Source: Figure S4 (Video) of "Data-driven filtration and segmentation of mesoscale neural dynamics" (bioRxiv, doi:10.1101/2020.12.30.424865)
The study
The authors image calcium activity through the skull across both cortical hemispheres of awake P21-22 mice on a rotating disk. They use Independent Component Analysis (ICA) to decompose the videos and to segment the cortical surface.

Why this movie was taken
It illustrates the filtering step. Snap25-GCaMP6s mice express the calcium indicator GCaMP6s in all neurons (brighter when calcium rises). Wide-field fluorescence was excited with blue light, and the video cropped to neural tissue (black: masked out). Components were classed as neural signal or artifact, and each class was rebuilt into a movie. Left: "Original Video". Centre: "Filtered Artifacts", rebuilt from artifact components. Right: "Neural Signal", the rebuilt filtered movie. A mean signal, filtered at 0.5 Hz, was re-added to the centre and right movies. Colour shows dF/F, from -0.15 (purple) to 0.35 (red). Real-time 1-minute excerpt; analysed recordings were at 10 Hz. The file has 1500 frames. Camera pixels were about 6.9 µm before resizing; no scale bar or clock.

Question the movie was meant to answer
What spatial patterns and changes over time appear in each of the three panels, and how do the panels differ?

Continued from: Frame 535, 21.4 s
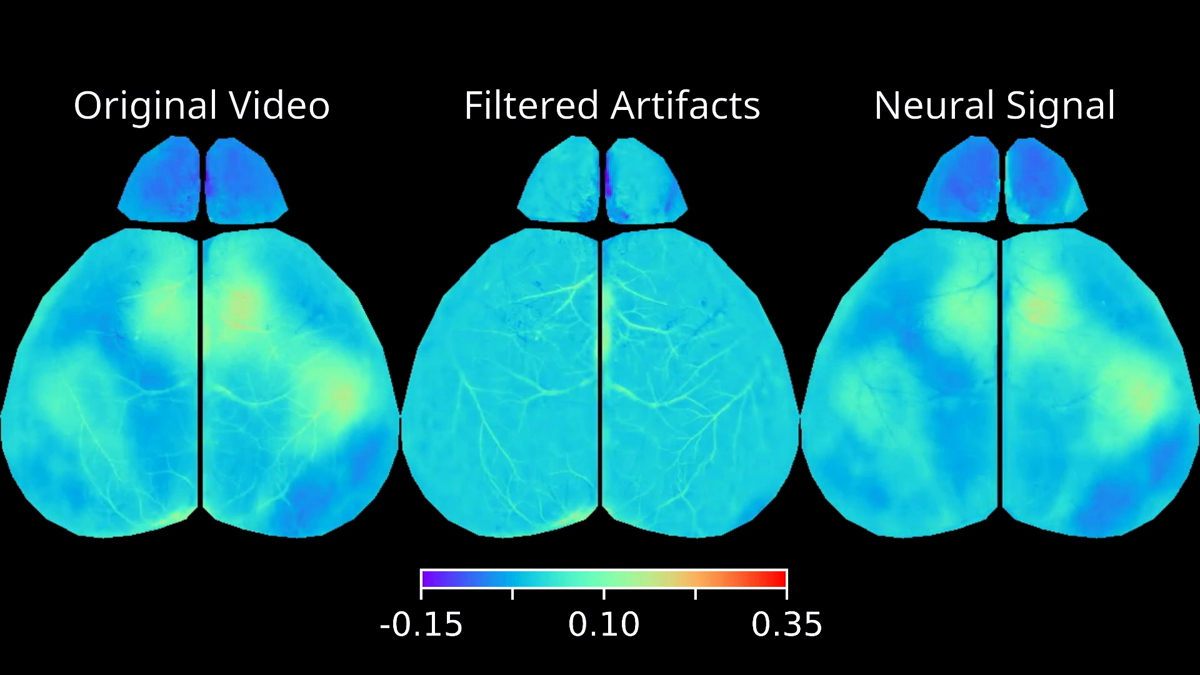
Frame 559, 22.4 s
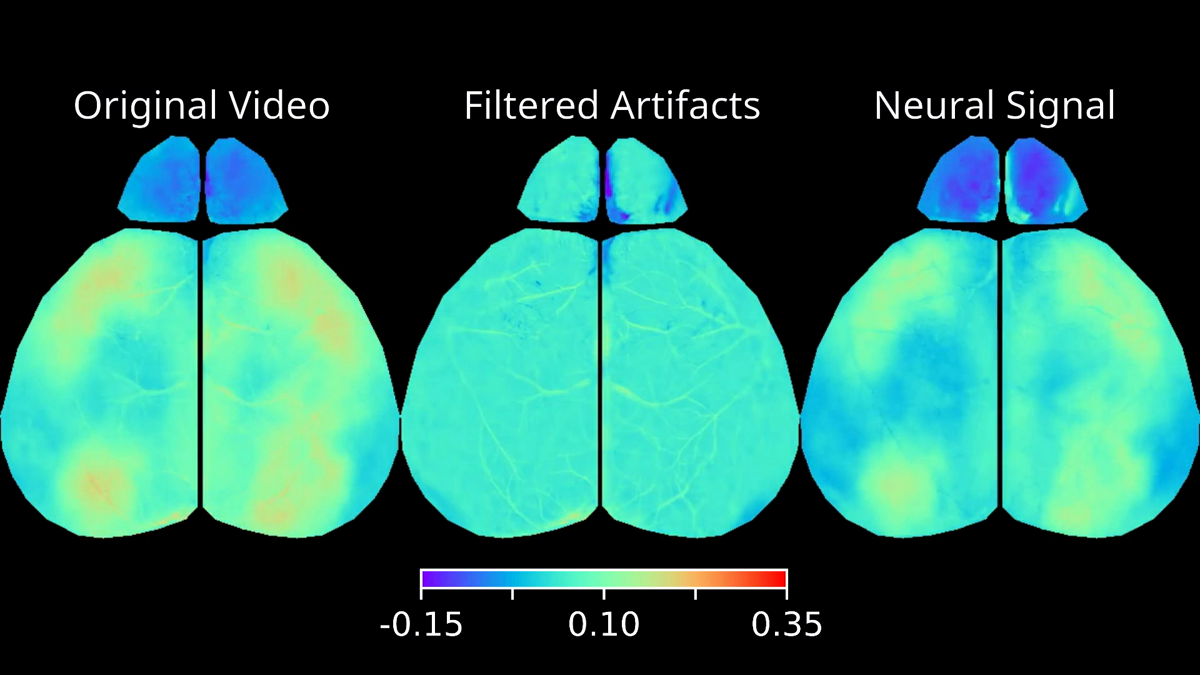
The cortex moves from frontal and lateral activity through a parietal relay to joint frontolateral and visual activation, all within a second. The medial frontal and lateral foci persist to 21.5 s as the visual troughs deepen, spread into a diffuse frontolateral rise at 21.6 s, then fade. Small paired medial-parietal foci, probably hindlimb or trunk cortex, replace them and spread laterally by 22.0 s, mainly in one hemisphere, while visual cortex stays low. By 22.2 s frontolateral and visual cortex jump together on both sides, strengthening by 22.4 s. Visual activity forms a compact patch in one hemisphere and a band continuous with parietal cortex in the other. Synchronous thalamic or arousal drive probably recruits these distant areas; calcium entry can rise this fast, whereas blood volume rarely does.

The neural panel keeps this sequence. The artifact parenchyma brightens uniformly, as the re-added mean predicts. Its central vessel brightens during parietal activity and is dark in the neural panel, then loses that extra contrast by 22.4 s as activity leaves the medial cortex beneath it. The original vessel hardly changes throughout, so these swings cancel between the two panels, as misassigned neural signal would.

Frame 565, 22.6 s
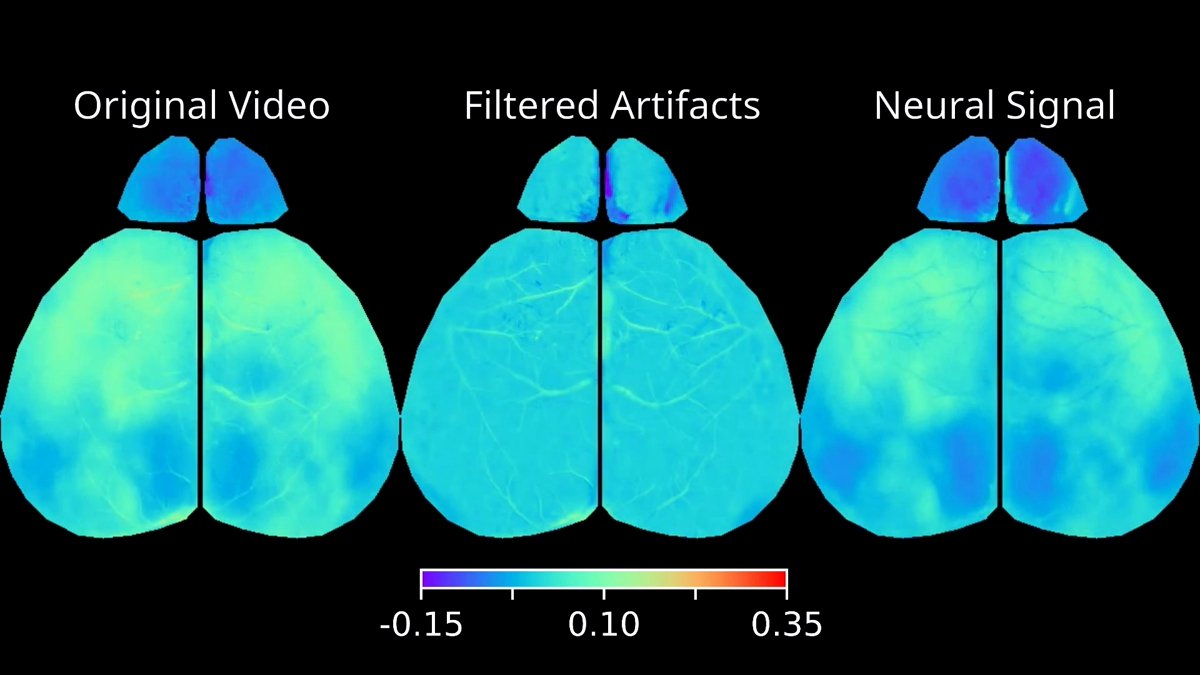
The joint frontolateral and visual activation breaks apart, with visual cortex leaving first. Visual cortex weakens on both sides while the frontolateral domains briefly strengthen and paired medial-parietal troughs deepen. The two areas therefore do not simply follow one shared drive, as I suggested at 22.4 s; they were probably recruited together but sustained separately.

By 22.6 s the frontolateral peaks have collapsed into weak, diffuse activity across frontal and lateral cortex. Retrosplenial cortex and the posterolateral margins fall on both sides, while parietal cortex recovers mainly in one hemisphere. Reduced firing probably contributes, but the drop is fast for GCaMP6s decay, so blood absorption, movement or uneven frame timing could exaggerate it.

The neural panel keeps this regional sequence, whereas the artifact parenchyma dims uniformly with the mean. Frontal vessels stand out again in the artifact panel and are dark in the neural panel as activity spreads medially beneath them, so vessel contrast again follows local rather than overall activity.

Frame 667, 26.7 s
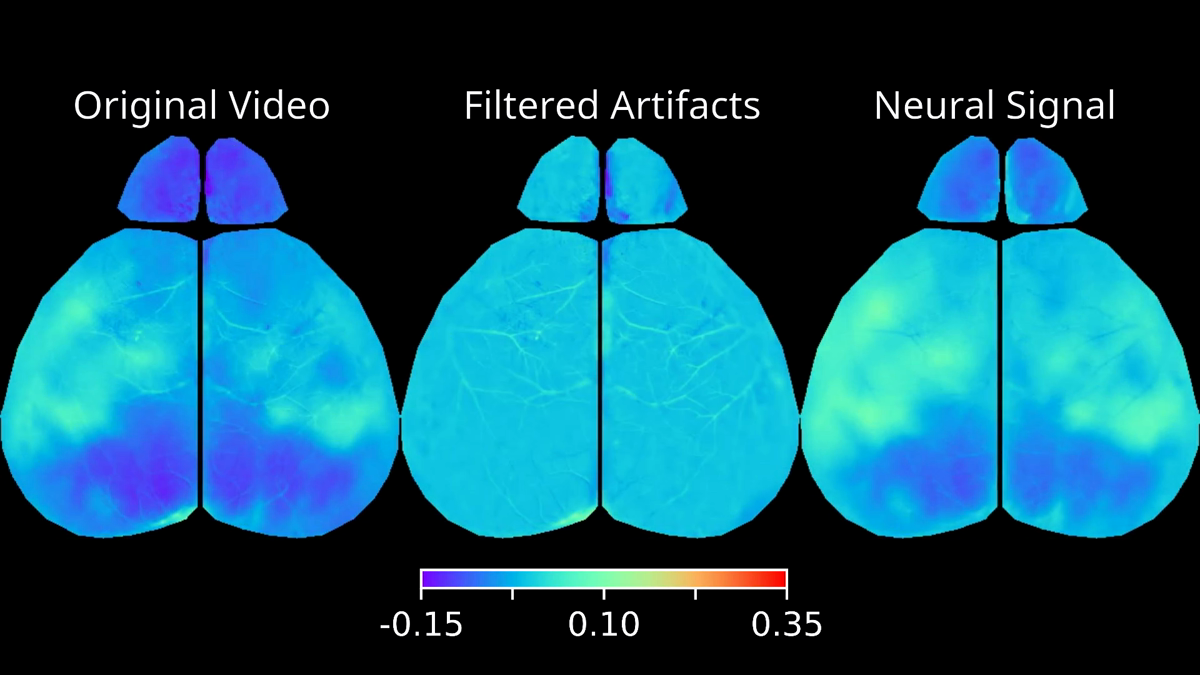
The cortex passes from repeated frontolateral bursts through a symmetric sensorimotor network into a lopsided state, then a brief cortex-wide shutdown. Frontolateral cortex fires again at 23.0 s on both sides, near 0.15, with posterior activity mainly in one hemisphere. Medial-parietal activity at 23.3 s gives way by 24.0 s to medial frontal, probably secondary motor, cortex and paired lateral, perhaps barrel, domains; the lateral domains outlast the frontal one. By 25.3 s most cortex falls. One hemisphere keeps broad posterior activity and adds a probable forelimb or trunk somatosensory focus at 26.0 s, while the other retains mainly a small posterior focus. One-sided sensory or motor drive could explain this. At 26.5 s almost all cortex drops together, the lowest cortical mean so far. Within about 0.25 s sensorimotor cortex re-engages on both sides, unequally, while visual and retrosplenial cortex stay low, so the areas go down together but return separately.

The neural panel keeps the asymmetry, which the artifact parenchyma lacks, but raises the background by filtering the slow mean. The central vessel, bright in the artifact panel and dark in the neural panel during medial activity, loses contrast as that activity ends, supporting local coupling.

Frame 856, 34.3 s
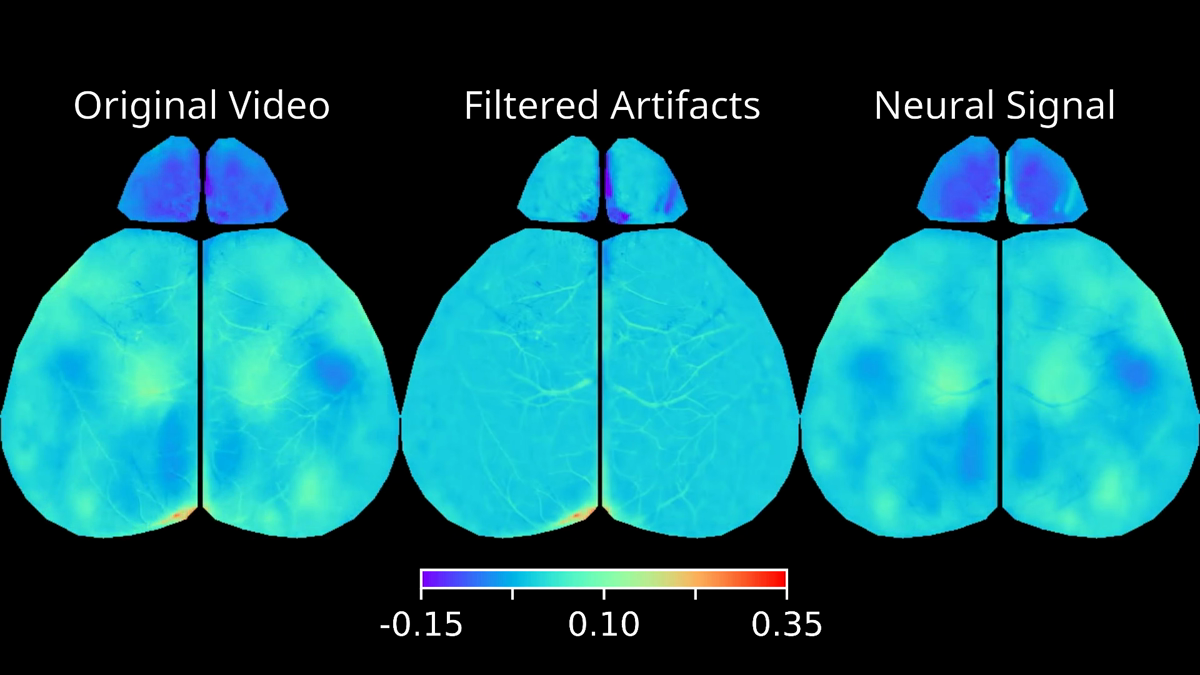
The cortex swings between posterior, medial and frontolateral networks, including an intense visual burst. By 27.2–28.0 s a medial strip including retrosplenial cortex activates while visual cortex keeps paired troughs; medial frontal and lateral foci flash at 28.6 s, and by 29.1 s activity fills posterior cortex, then drops by 30.5 s. Probable visual cortex then climbs on both sides from 30.7 s to about 0.27 dF/F at 31.0 s, with retrosplenial cortex and nearly equal hemispheres, and loses more than half by 31.3 s. Weaker visual activity persists to 32.1 s. Posterior cortex next collapses, deepest at 33.3–33.4 s, while frontolateral cortex rises mainly in the hemisphere that was weaker at 26.7 s. At 34.3 s paired medial-parietal foci sit between lateral, probably barrel, and retrosplenial troughs. Changing thalamocortical or arousal drive could explain this, with callosal coupling synchronising the sides without equalising them.

The neural panel keeps these patterns but lifts the 33.3 s trough. Vessel sign follows local activity: in the artifact panel, vessels are bright over active visual cortex at 31.0–31.7 s and some turn dark over low posterior cortex at 33.3 s, with the neural panel opposite. This strengthens the misassigned-signal explanation. The posterior sinus, also bright at 34.3 s, stays out of the neural panel, fitting a separate vascular or motion source.

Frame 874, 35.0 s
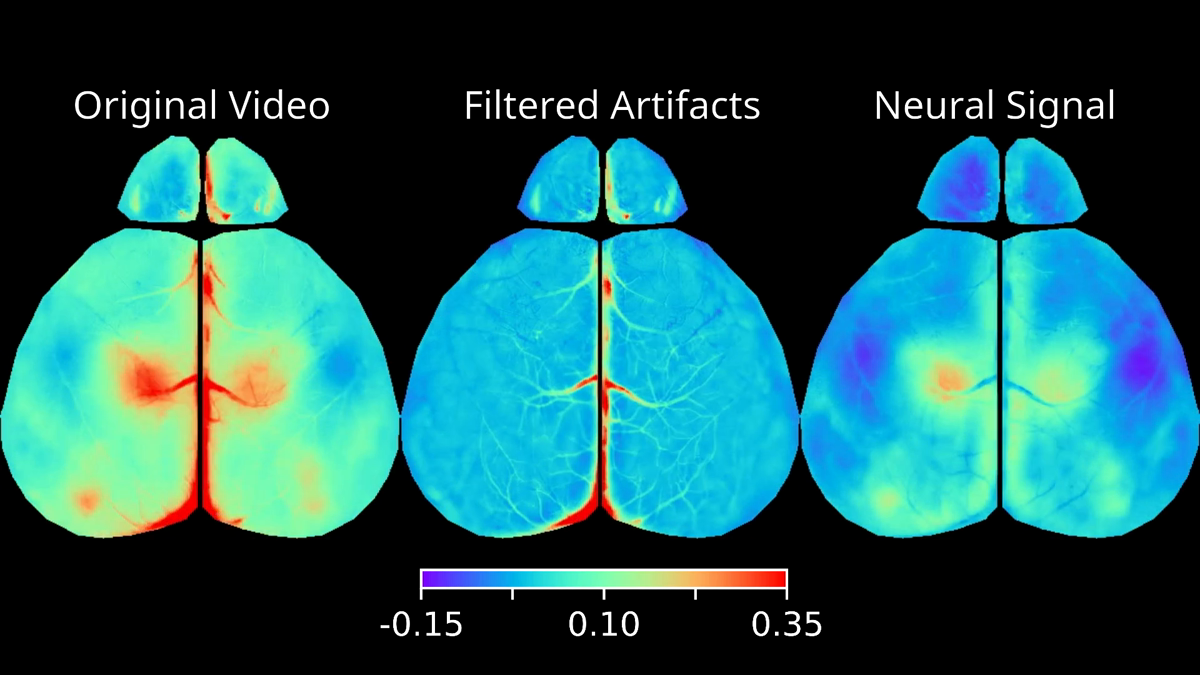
Medial-parietal cortex, probably hindlimb and trunk somatosensory, activates strongly. One hemisphere leads from 34.4 s and stays stronger, while its partner rises mainly after 34.7 s. Retrosplenial troughs fill by 34.7 s and small paired posterior, probably visual, foci strengthen, while the lateral, perhaps barrel, areas stay low. Renewed calcium entry, perhaps from hindlimb or trunk input, could explain this selective rise.

From 34.6 s the venous-sinus flare intensifies at the posterior edge, then extends forward along the midline into its tributaries and the medial bulb edge. This repeats the pairing at 3.2 s, so body movement may drive both sensory activity and brain displacement or venous blood loss, though no behaviour is shown.

The artifact panel captures most of the flare, but the neural panel keeps a light midline strip. Its deepening lateral troughs largely reflect mean filtering, since the original's do not deepen. The central vessel outshines neighbouring cortex in the original, so misassigned neural signal, which I favoured at 34.3 s, cannot alone explain it; its dark trace in the neural panel again suggests over-subtraction.

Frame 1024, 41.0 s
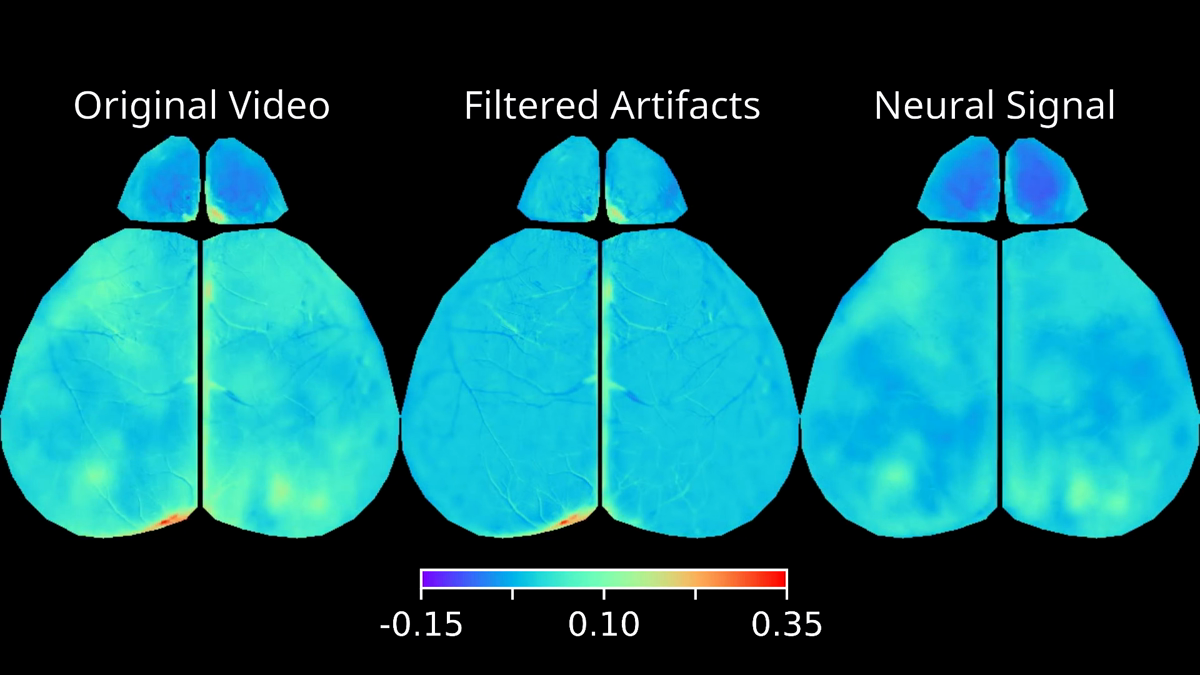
The cortex completes its largest bout, then settles into a quiet state. By 36.0 s medial-parietal and probable visual cortex are strongly active on both sides, and the parietal partner that lagged at 35.0 s has overtaken in area. At 36.4–37.0 s nearly all cortex is raised, averaging 0.22 dF/F, while the visual cores begin to weaken. Medial-parietal cortex surges again at 37.6 s, then contracts and fades by 39.0 s as visual cortex re-engages. After a cortex-wide dip at 39.8 s, one parietal area and a frontolateral focus in the other hemisphere return briefly; mainly small posterior foci remain by 41.0 s. Running could explain this: in adult mice, locomotion starts with cortex-wide activation and somatosensory nodes stay most active during steady walking (PMC10120783). No behaviour is shown here.

The neural panel keeps the regional sequence but strongly reduces its amplitude, because filtering the mean removes the slow global rise whatever its source.

At 37.0–37.5 s the midline sinus signal and vessel contrast fall steeply in the original and the bulbs dip, while parietal cortex stays high. So sudden a step fits brain displacement. From about 40 s one midline margin stays bright and a neighbouring central-vein segment stays dark, so position or blood volume has not returned. Sinus signal lingers at the posterior edge and beside the bulbs.

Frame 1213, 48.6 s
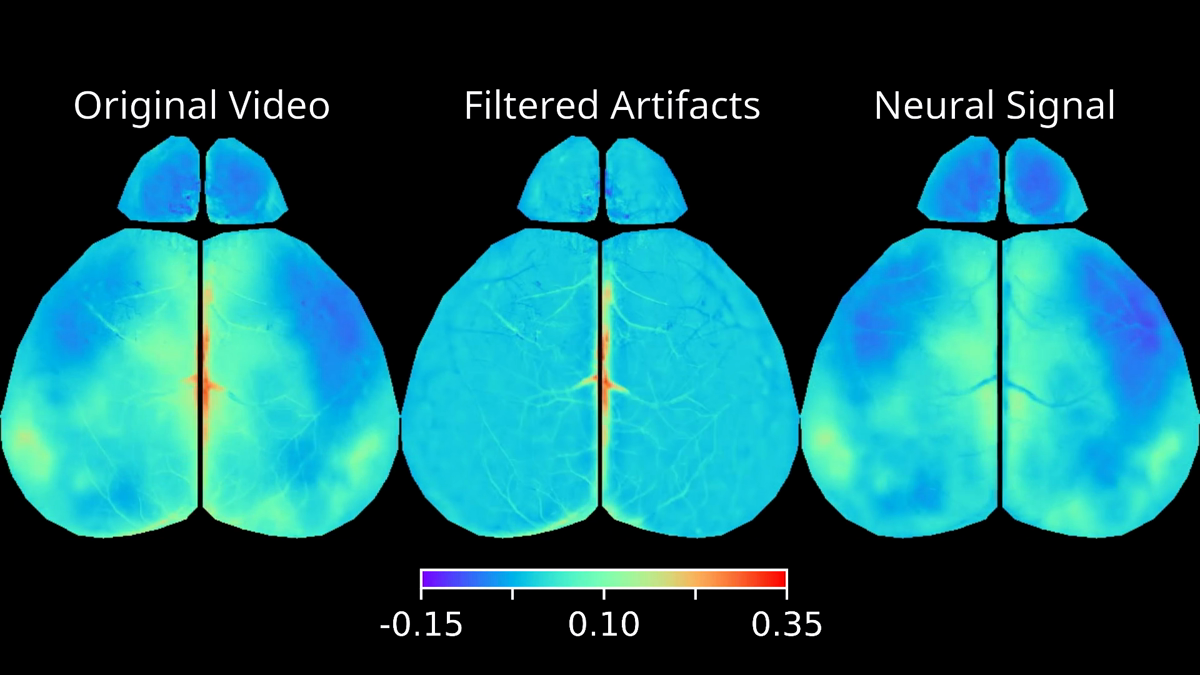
The cortex falls into one of its deepest troughs, then re-engages through a succession of networks, so the quiet at 41.0 s was only brief. At 42.2–42.6 s nearly all cortex is low, with visual cortex lowest on both sides; reduced firing and delayed blood absorption after the large bout may combine. By 43.3–43.9 s medial frontal, medial posterior and paired lateral, probably barrel, areas activate while visual cortex stays low. The pattern then inverts: at 44.5–44.7 s visual cortex peaks on both sides, near 0.11, as frontal and lateral cortex sink. Frontolateral cortex follows at 45.7 s, retrosplenial cortex peaks at 46.1 s and a mainly one-sided lateral domain appears at 47.3 s. At 47.9 s medial frontal and lateral cortex fire together on both sides, the lateral foci near 0.14. By 48.6 s the medial strip returns with paired posterolateral foci, perhaps auditory cortex, as frontolateral cortex falls.

The neural panel keeps these patterns but lifts the 42.2 s trough and the bulbs through mean filtering.

The artifact panel's midline now stays raised throughout, with swings that follow medial activity. The swings favour local coupling, neural or vascular. The constant part, visible in the original, is a lasting change left by the bout, in blood volume or brain position.

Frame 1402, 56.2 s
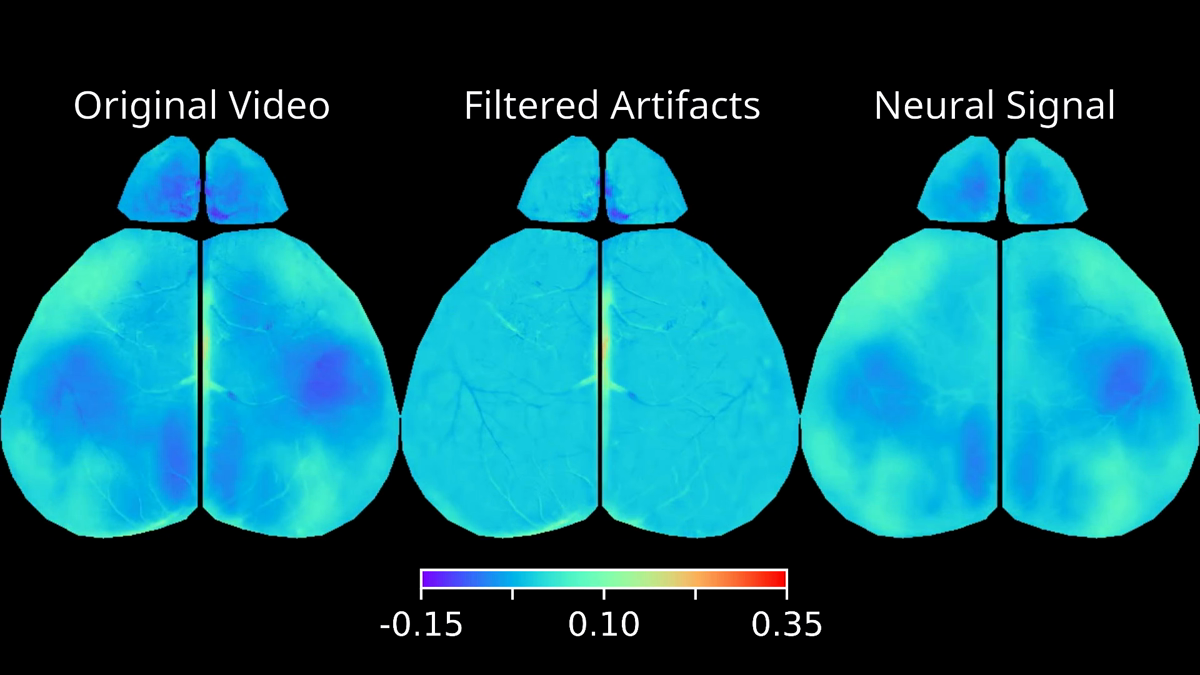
The cortex drops out of the medial network almost everywhere by 49.9 s, deepest in medial sensorimotor cortex, then cycles front to back and forward again. Frontolateral cortex fires abruptly on both sides at 50.3 s, near 0.15, its strongest activation since 37.6 s, over parietal and visual troughs; it weakens to a broad frontal rise by 51.1 s, with patchy bulb brightening. Retrosplenial cortex takes over at 52.3 s, then lateral-parietal areas activate from 52.8 s as frontolateral cortex sinks, lowest at 53.6 s. After medial frontal and lateral activity at 54.6 s, visual cortex jumps at 55.0 s mainly in one hemisphere, and bilateral frontal and lateral bands follow at 55.4 s. By 56.2 s weaker frontolateral and visual domains surround paired lateral, probably barrel, and retrosplenial troughs. Changing thalamocortical or arousal drive, with one-sided input at 55.0 s, could explain this.

The neural panel keeps this sequence, including the asymmetry, but lifts the 49.9 s trough and bulbs through mean filtering.

Midline signal peaks as medial cortex activates at 52.3–52.8 s but never falls back to its level before the large bout, so only its swings suggest local coupling. Lateral vessels turn from bright to dark by 56.2 s; they also stand out in the original, so changing blood absorption or movement probably contributes beyond misassigned neural signal.

